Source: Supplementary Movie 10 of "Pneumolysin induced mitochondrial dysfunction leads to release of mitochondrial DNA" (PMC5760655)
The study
The authors expose human alveolar epithelial cells and living human lung tissue to pneumolysin (PLY), the pore-forming toxin of Streptococcus pneumoniae, or to the bacteria with and without the toxin, and use live imaging to examine the mitochondria.

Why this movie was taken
It is the low-dose condition of a set of three; the other two are a tenfold higher dose (1.0 µg/ml) and unstimulated cells. A549 cells, a human alveolar epithelial line, are loaded with TMRE (red), a dye that accumulates in mitochondria according to their membrane potential; it is used in non-quenching mode, so dimmer red means depolarization and steady red means the potential is kept. Grey is the transmitted-light (DIC) image. PLY is given at 0.1 µg/ml, a dose the authors call sub-lytic; the label "+ PLY" marks its presence. Single panel, confocal time-lapse; the printed clock runs from -60 s to 800 s. Scale bar 35 µm.

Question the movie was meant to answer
Does the mitochondrial membrane potential change after a low dose of PLY, and if so, when, how fast and in which cells?

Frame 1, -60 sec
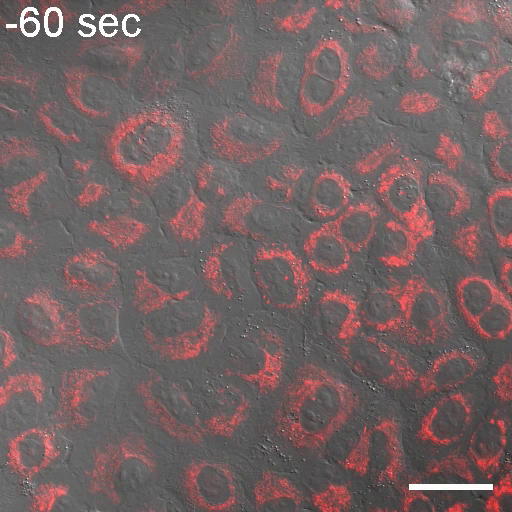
These A549 cells form a nearly continuous, flat epithelial sheet, and their mitochondria are energised before any toxin arrives. The respiratory chain pumps protons out of the mitochondrial matrix, making its interior strongly negative; that voltage drives ATP synthesis and calcium uptake, and it also draws in the cationic dye TMRE. Essentially every cell with cytoplasm in the focal plane holds TMRE in granular to thread-like mitochondria, packed in rings or crescents around dye-free nuclei. Brightness differs between neighbours, probably through mitochondrial density, dye loading and focal depth as well as potential, so each cell is best compared with itself later.

The plasma membranes appear to be coping normally: DIC shows spread cells with smooth nuclei and distinct nucleoli, and no widespread blebbing or swelling. Several cells contain paired nuclei or are closely apposed daughters, as expected in a proliferating line.

From other work, PLY binds membrane cholesterol and assembles into large ring-shaped pores that admit calcium, which can overload mitochondria and collapse their potential; cells can counter this by shedding or internalising damaged membrane. The experiment asks whether a sub-lytic dose, which should leave most cells intact, still depolarises their mitochondria. This frame, a minute before time zero, supplies the polarised baseline.

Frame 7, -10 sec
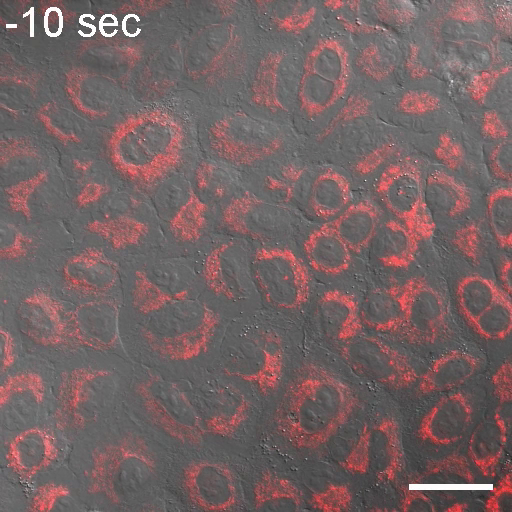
The mitochondria hold their membrane potential through this last stretch before toxin: cell by cell, TMRE stays about as bright at -10 s as at -60 s, from the strongly labelled binucleate cells to their paler neighbours, and no cell loses its dye. Proton pumping is therefore probably keeping pace with proton re-entry through ATP synthase and leak. The mitochondria keep their perinuclear rings and crescents, with only slight local shifts in their granular texture, probably from ordinary organelle movement and small focus changes. DIC likewise shows no new blebs, swelling or retraction, so the plasma membranes appear intact.

The persistent brightness differences between neighbours are thus stable traits of each cell rather than signs of ongoing depolarisation. Over these 50 s, imaging light causes no obvious bleaching or photodamage, though this cannot rule out slow dye loss over the full recording. The "+ PLY" label is still absent, so this remains baseline.

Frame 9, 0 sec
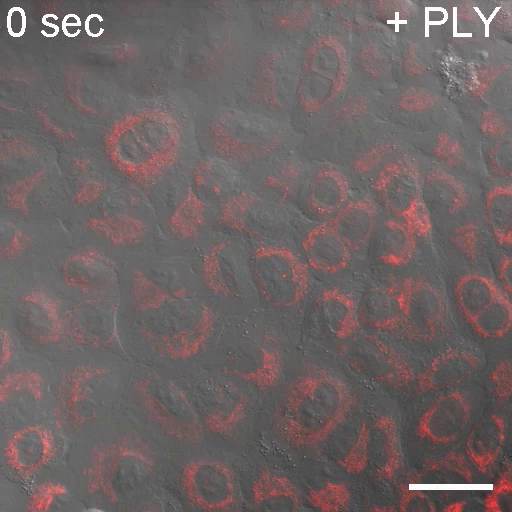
The cells have just met PLY, and their TMRE signal drops in a single step between -10 and 0 s, but this is probably not yet a mitochondrial response. Nearly every cell dims at once, most strongly toward one side of the sheet, while DIC detail softens in the same region and a granular cell or cell remnant above the sheet sharpens. That combination points to a focus shift as toxin was added; local dilution of the dye could contribute.

The mitochondria still hold TMRE in the same perinuclear rings and crescents, and the nuclei stay dark, so they remain at least partly polarised. The cells show no clear blebbing, swelling or retraction. PLY must still bind cholesterol, oligomerise and let in enough calcium to burden mitochondria, so a uniform collapse this early at a sub-lytic dose seems unlikely, though slight early depolarisation cannot be excluded. Recovery of TMRE once focus returns would support the optical reading; continued loss in focused cells would argue for depolarisation.

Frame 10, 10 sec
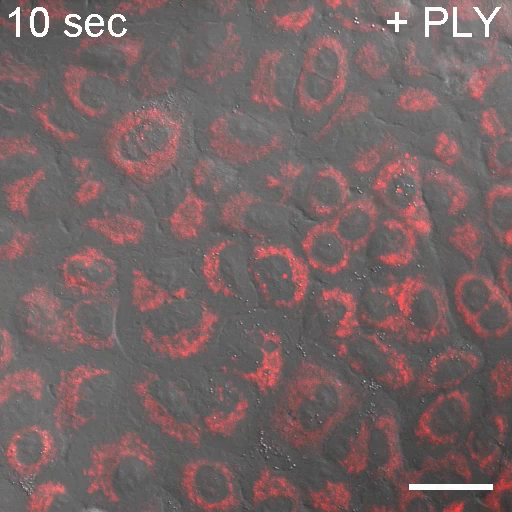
The mitochondria are still energised after about 10 s with PLY: TMRE returns across nearly the whole sheet, most strongly in the cells that had dimmed most. The same perinuclear rings and crescents refill and nuclei stay dark, so dye has not spilled from the mitochondria. Cell borders sharpen in DIC over the same interval while the granular cell remnant above the sheet blurs. This supports the earlier reading that the drop at 0 s was mainly a focus shift; a brief, synchronous depolarisation and recovery is far less likely.

A few cells, such as the large binucleate one low in the sheet, look more diffuse instead, probably because their mitochondria lie at another height. PLY may already be binding cholesterol and assembling pores, but any calcium entry has not yet caused an evident loss of potential. The cells show no blebbing or swelling, so there is no sign of lysis.

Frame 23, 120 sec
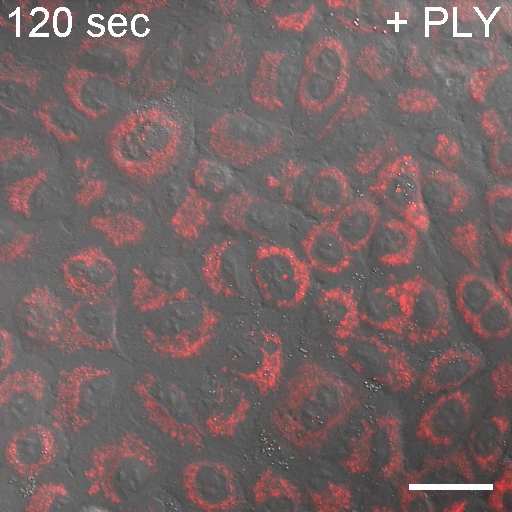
The mitochondria stay energised through the first two minutes with PLY, although their TMRE is not steady. The signal rises to about 6% above baseline at 60 s, then slides across most of the sheet to about 4% below it by 120 s. DIC detail softens over the same later minute, so a focal drift probably explains most of the slide; a small sheet-wide loss of potential cannot be separated from it. Perinuclear rings and crescents persist in essentially every cell, nuclei remain dark and no cell empties.

The toxin may already be admitting calcium. In the authors' companion movie at this dose, the Rhod-2 signal nearly doubles within about a minute, so a complete absence of working pores is unlikely. These mitochondria can probably take up such a load while proton pumping keeps up, helped by calcium extrusion and membrane repair; TMRE alone cannot show this.

Mitochondria look more granular in some cells than at 10 s and nucleoli stand out better, including in the large binucleate cell low in the sheet, probably through focus, although early fragmentation cannot be excluded. The cells keep their borders, without evident swelling or blebbing.

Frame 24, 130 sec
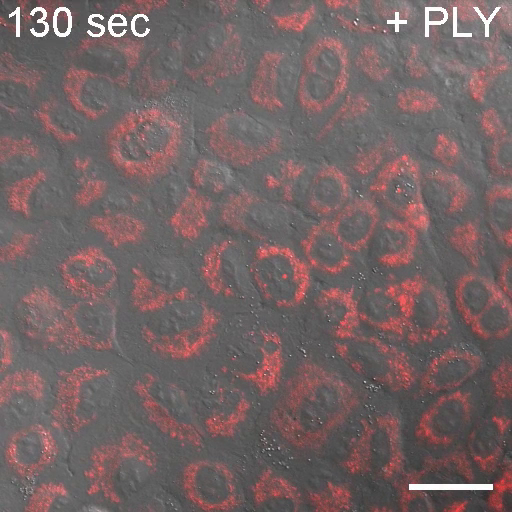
The mitochondria remain polarised at 130 s, with no visible response to PLY over these 10 s. Each cell keeps its own TMRE level and perinuclear pattern, from the brightly labelled cell carrying refractile granules to its paler neighbours. The slight softening in the cluster of rounded nuclei beside it is no larger than the earlier wavering. No cell loses its dye abruptly, as would be expected if calcium overload had opened the permeability transition pore throughout its mitochondria.

Mitochondrial texture is, if anything, a little smoother than at 120 s, which favours focus over fragmentation as the reason for the earlier graininess. Cell borders and nuclei also hold their shape, so any pores present are not causing evident swelling. Probably pore formation is still sparse or balanced by calcium extrusion and membrane repair, but a slower or later loss of potential is not excluded.

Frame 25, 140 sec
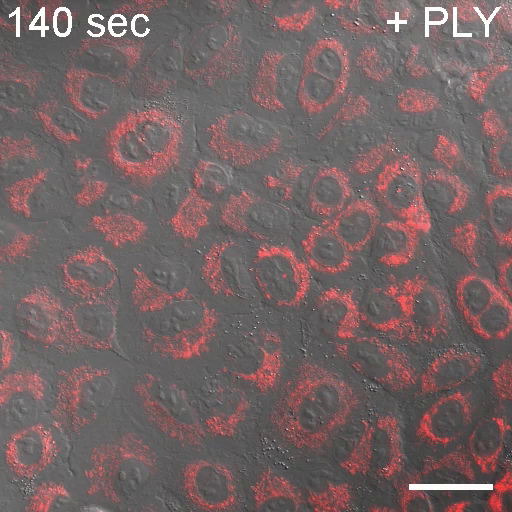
The mitochondria still hold their membrane potential at 140 s. TMRE becomes crisper and somewhat brighter around many nuclei, including the clustered rounded cells and the binucleate cell beside them. Nuclear outlines and nucleoli sharpen in DIC at the same time, so a focal shift probably accounts for most of this gain, rather than hyperpolarisation. A few cells toward the opposite side of the sheet look slightly paler and grainier, but they keep their perinuclear pattern, and the difference stays within the earlier wavering.

The large binucleate cell low in the sheet now shows a more distinct mitochondrial ring, supporting the earlier view that its diffuse look came from mitochondria lying at another height. The newly distinct nuclear edges could hint at slight nuclear or cytoplasmic swelling from ion entry through pores, but nuclei have not clearly enlarged and cells show no blebs. Any PLY pores present are therefore not yet visibly overwhelming proton pumping or volume control.

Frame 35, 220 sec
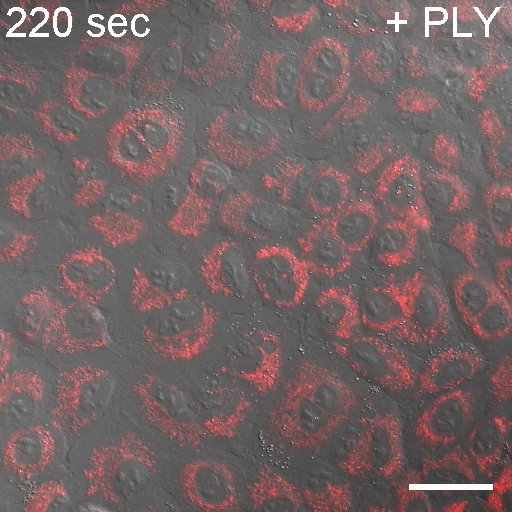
The mitochondria begin to lose TMRE slowly while staying energised. From 140 to 220 s the sheet's mean signal slips by about 5%, and more, about 13%, in the clustered rounded cells, whose rings become thinner and grainier. Overall DIC detail hardly changes over these 80 s, so the earlier blur does not simply repeat. Unstimulated cells in the companion movie lose less than 1% over the same interval, which makes bleaching alone a poor explanation.

A mild fall in mitochondrial potential is therefore possible, as calcium or sodium entering through PLY pores raises the load on proton pumping. Partial loss of the plasma-membrane potential would also let some dye leave, and local focal shifts may add to the paling. No cell empties and nuclei stay dark, so this is not collapse.

One spread cell also changes shape: it progressively draws in a pointed process, leaving a blunter, ruffled edge closer to its nucleus, while its mitochondria keep nearly all their TMRE. In astrocytes, PLY at 0.1 µg/ml causes actin-dependent retraction of processes within 30 minutes (PMC3210454). The same could be happening here, although ordinary tail retraction in a motile cell fits too.

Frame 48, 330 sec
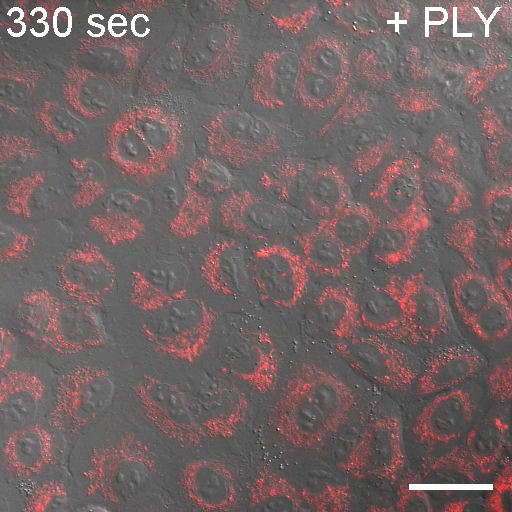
The mitochondria remain energised at 330 s but go on losing TMRE slowly. The sheet's mean signal falls by a further 4% from 220 s, to about 89% of its level before toxin, against 97% in unstimulated cells at this time. The clustered rounded cells and the paired-nucleus cell near the top of the sheet keep fading at a slower pace, while cells on the opposite side fade less. DIC detail is as crisp as at 220 s or slightly crisper, so overall blurring does not explain the loss. The perinuclear patterns persist, nuclei stay dark, and no cell empties or wave crosses the sheet.

A partial load on the proton gradient, shared by many cells, fits this better than permeability-transition opening, which should empty individual cells abruptly. Mitochondria look more punctate in several cells, but texture relative to brightness barely changes across the sheet, so calcium-driven fission is not established.

Nucleoli and nuclear edges sharpen in many cells. Ion and water entry could alter the optical contrast of the cytoplasm, although focus is an alternative. The cells show no obvious swelling or blebbing, so calcium extrusion and membrane repair probably still contain any PLY damage.

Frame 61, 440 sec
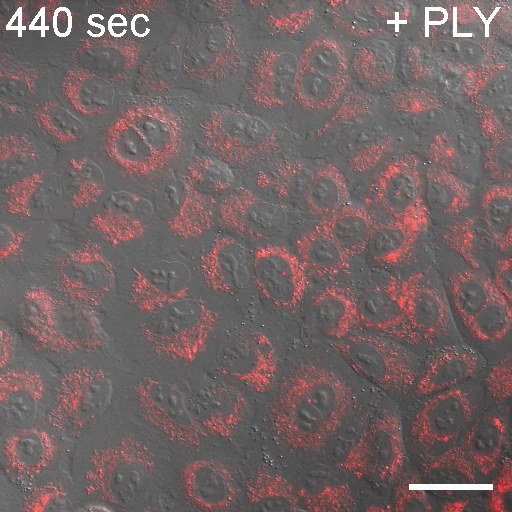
The mitochondria still hold most of their membrane potential after more than seven minutes with PLY, but the slow loss of TMRE continues. The sheet falls from about 89% to 84% of its level before toxin, with unstimulated cells still near 96%. Part of this comes in a small step near 400 s, when DIC detail briefly softens; the detail returns by 440 s but most of the lost signal does not. The clustered rounded cells are down to roughly 78%. Each cell keeps its perinuclear ring or crescent and a dark nucleus, and none empties abruptly.

The loss is thus graded and widely shared, as expected if pore traffic slightly outpaces proton pumping or partly depolarises the plasma membrane, which also helps hold the dye in the cell. Local focus and dilution of dye by the added medium remain alternative contributors.

Mitochondrial granularity does not build steadily, which weakens the case for ongoing calcium-driven fission. The mitochondria shift slightly within their crescents, as ordinary organelle movement would produce, and the cells show no obvious blebbing or swelling. Membrane repair and calcium extrusion are probably preventing collapse, although later failure remains possible.

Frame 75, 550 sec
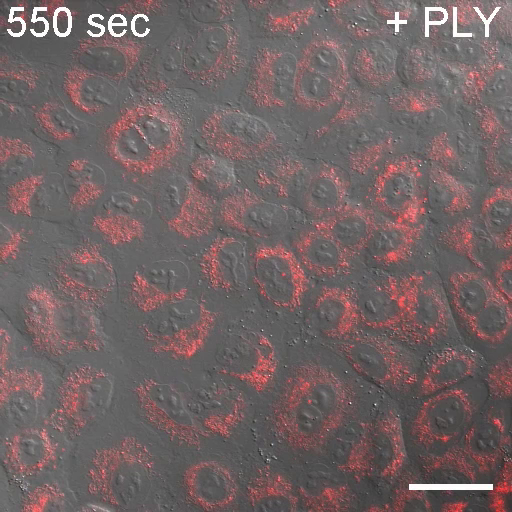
The mitochondria remain energised past nine minutes with PLY, and their TMRE declines only slowly: the sheet loses a further 2 to 3%, reaching about 82% of its level before toxin. Cells on the side opposite the cluster lose very little in this interval, although they too are below their earlier level. Nuclei remain dark, perinuclear rings and crescents persist, and no cell empties.

The clearest change is local. The dense mitochondrial mass in the corner between the refractile-granule cell and the neighbour beside it becomes thinner and grainier, losing almost a fifth of its signal, while the ring around the refractile-granule cell's nucleus slightly gains. Mitochondria are therefore probably being drawn back toward that nucleus as the cell pulls in its corner, rather than depolarising in place.

Two rounded cells near the sheet's edge show more distinct outlines, which could be slight swelling from ion entry or a focal effect. With no clear blebbing or lysis, membrane repair and calcium extrusion probably still offset most of the damage from whatever pores PLY has made.

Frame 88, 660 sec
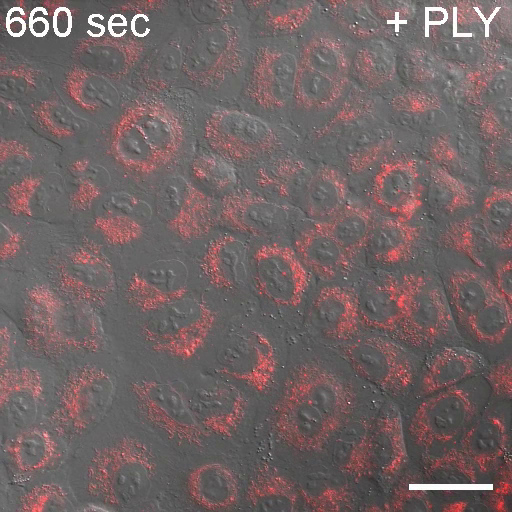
The mitochondria remain largely polarised at 660 s, eleven minutes into PLY exposure, while the gentle sheet-wide loss of TMRE goes on. The mean signal is now about 80% of its level before toxin, against 95% in unstimulated cells. Each cell keeps its own perinuclear ring or crescent around a dark nucleus, and no front of loss spreads between neighbours.

The refractile-granule cell continues to draw in its corner. The mitochondrial mass between it and its neighbour thins further, to about half its original signal, while bright mitochondria gather around the cell's own nucleus and the cell as a whole keeps its dye. That is organelle redistribution with retraction, and not progressive depolarisation of this cell.

Near the opposite corner of the sheet, one cell rounds its outer margin into a sharper ridge and the edge of its neighbour becomes a distinct crease. Slight contraction or spreading is likely here because the border changes shape over minutes; focus may sharpen its appearance. The two rounded cells near the sheet's edge do not clearly enlarge. With no evident blebbing or lysis, the proton gradient is at most partly reduced.

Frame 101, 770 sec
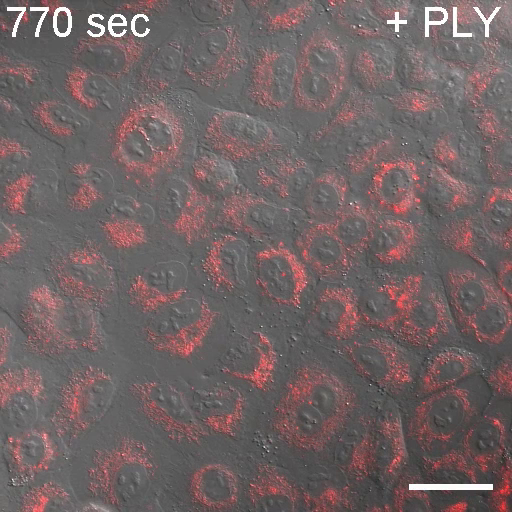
The mitochondria remain energised at 770 s, almost thirteen minutes into PLY exposure, although TMRE continues its slow decline to about 77% of its level before toxin. The loss is spread over many cells and has no abrupt onset in this interval. Each cell keeps its own ring, crescent or perinuclear patch, including the narrow strand of mitochondria between the nuclei of the large, brightly labelled binucleate cell, and nuclei stay dark.

Mitochondria also rearrange: some crescents and patches alter their outlines slightly, and a few bright points separate from the edge of the binucleate cell's ring. This probably reflects organelle movement along the cytoskeleton plus small focus changes; it does not amount to progressive fragmentation. The gap between the refractile-granule cell and its neighbour is now clear, with the former's bright mitochondria held close around its nucleus.

The cells otherwise keep their outlines without clear swelling, blebbing or detachment. Low-dose PLY therefore leaves proton pumping and volume control able to prevent collapse, probably at the cost of a modest fall in potential. Some of the dye loss could instead follow plasma-membrane depolarisation, bleaching or focus.

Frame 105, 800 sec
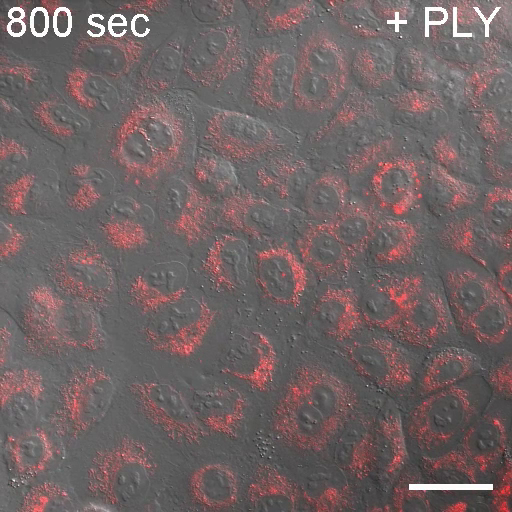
The mitochondria are still energised when the recording ends at 800 s, more than thirteen minutes into PLY exposure, and these last 30 s bring no new response beyond the same slow fading. Each cell keeps TMRE in its own ring or crescent around a dark nucleus, and none empties. In the refractile-granule cell, bright mitochondria at one edge of the ring gather into a more compact clump, probably through organelle movement or a small change of height. The cells keep their borders, without evident blebbing or lysis.

Across the movie, low-dose PLY causes no collapse of potential, but TMRE does fall gradually to about 76% of its level before toxin. Unstimulated cells end near 94%, and cells given ten times more toxin near 16%. Most of the low-dose loss comes after the first two minutes, without an abrupt step or a spreading front, and is shared by most cells to differing extents. A mild, graded depolarisation is therefore likely; plasma-membrane depolarisation, dye dilution and residual focus shifts could account for part of it. The synchronous dimming at 0 s was probably optical. Proton pumping probably avoids collapse because repair and calcium extrusion limit the load.

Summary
A549 mitochondria pump protons to maintain the matrix-negative voltage that retains TMRE. In other work, PLY pores admit calcium, and high doses collapse this voltage, while membrane repair opposes sub-lytic damage (PMC9074694). From -60 to -10 s the cells held stable, cell-specific TMRE signals. Nearly all dimmed at 0 s, when PLY was added, and recovered by 10 s as DIC detail returned, so this was probably a focus shift. Focus then varied until 140 s. From 140 s onward, mitochondria faded slowly and smoothly to about 76% of their starting TMRE at 800 s, while keeping their perinuclear pattern around dark nuclei. Unstimulated cells ended near 94% and high-dose cells near 16%. One spread cell drew in a pointed process by 220 s, and the refractile-granule cell pulled in a corner and its mitochondria between about 440 and 660 s. No cell evidently blebbed or lysed. The mitochondria thus probably lost a modest part of their potential without collapsing.

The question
Low-dose PLY causes no large or abrupt loss of membrane potential, but TMRE falls gradually. The loss can be followed from about 140 s, when focus settles; an earlier onset is hidden by refocusing. It averages roughly 2% of the starting signal per minute, several times the 0.4% per minute in unstimulated cells. Most cells share it to differing extents: the clustered rounded cells end near 69% and the paired-nucleus cell near the top near 61%, while the refractile-granule cell keeps about 90%. The high-dose movie differs in kind, with most cells losing more than half their signal within the first minute or two. The frames at -10, 140, 330, 550 and 800 s show the low-dose course. A mild depolarisation is the likeliest reading, but plasma-membrane depolarisation, dilution of dye by the added medium (the unstimulated movie shows no disturbance at 0 s) and residual focus shifts could contribute. Each condition is a single field, and later failure is not excluded.

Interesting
At the same dose, the companion Rhod-2 movie shows the signal nearly doubling within about 60 to 70 s and returning close to baseline by about ten minutes, with no rise in unstimulated cells. Toxin at this dose is therefore probably active. The slow TMRE loss here outlasts that calcium transient, so the mitochondria may recover from the calcium load more readily than from continuing ion leak. Confidence is moderate, since different cells were imaged; TMRE with a calcium sensor and a plasma-membrane potential dye in the same cells would test it.

Nucleoli, nuclear outlines and mitochondrial granules grow steadily more distinct in DIC after toxin, here and in the low-dose calcium movie, but not in unstimulated cells. Small pore fluxes could be altering cytoplasmic density or cell height. Focus contributes at 140 s but explains the later steady gain less well. Volume imaging and a non-pore-forming PLY mutant would distinguish these.

The two retractions are fairly clear, their link to PLY uncertain. In astrocytes, PLY at 0.1 µg/ml causes actin-dependent retraction that needs pore-forming capacity (PMC3210454); an actin reporter with and without toxin would show whether A549 cells do the same. Mitochondria look more punctate at the end, but their texture relative to brightness is close to that before toxin, so fission is not established; matrix-GFP z-stacks would settle it.

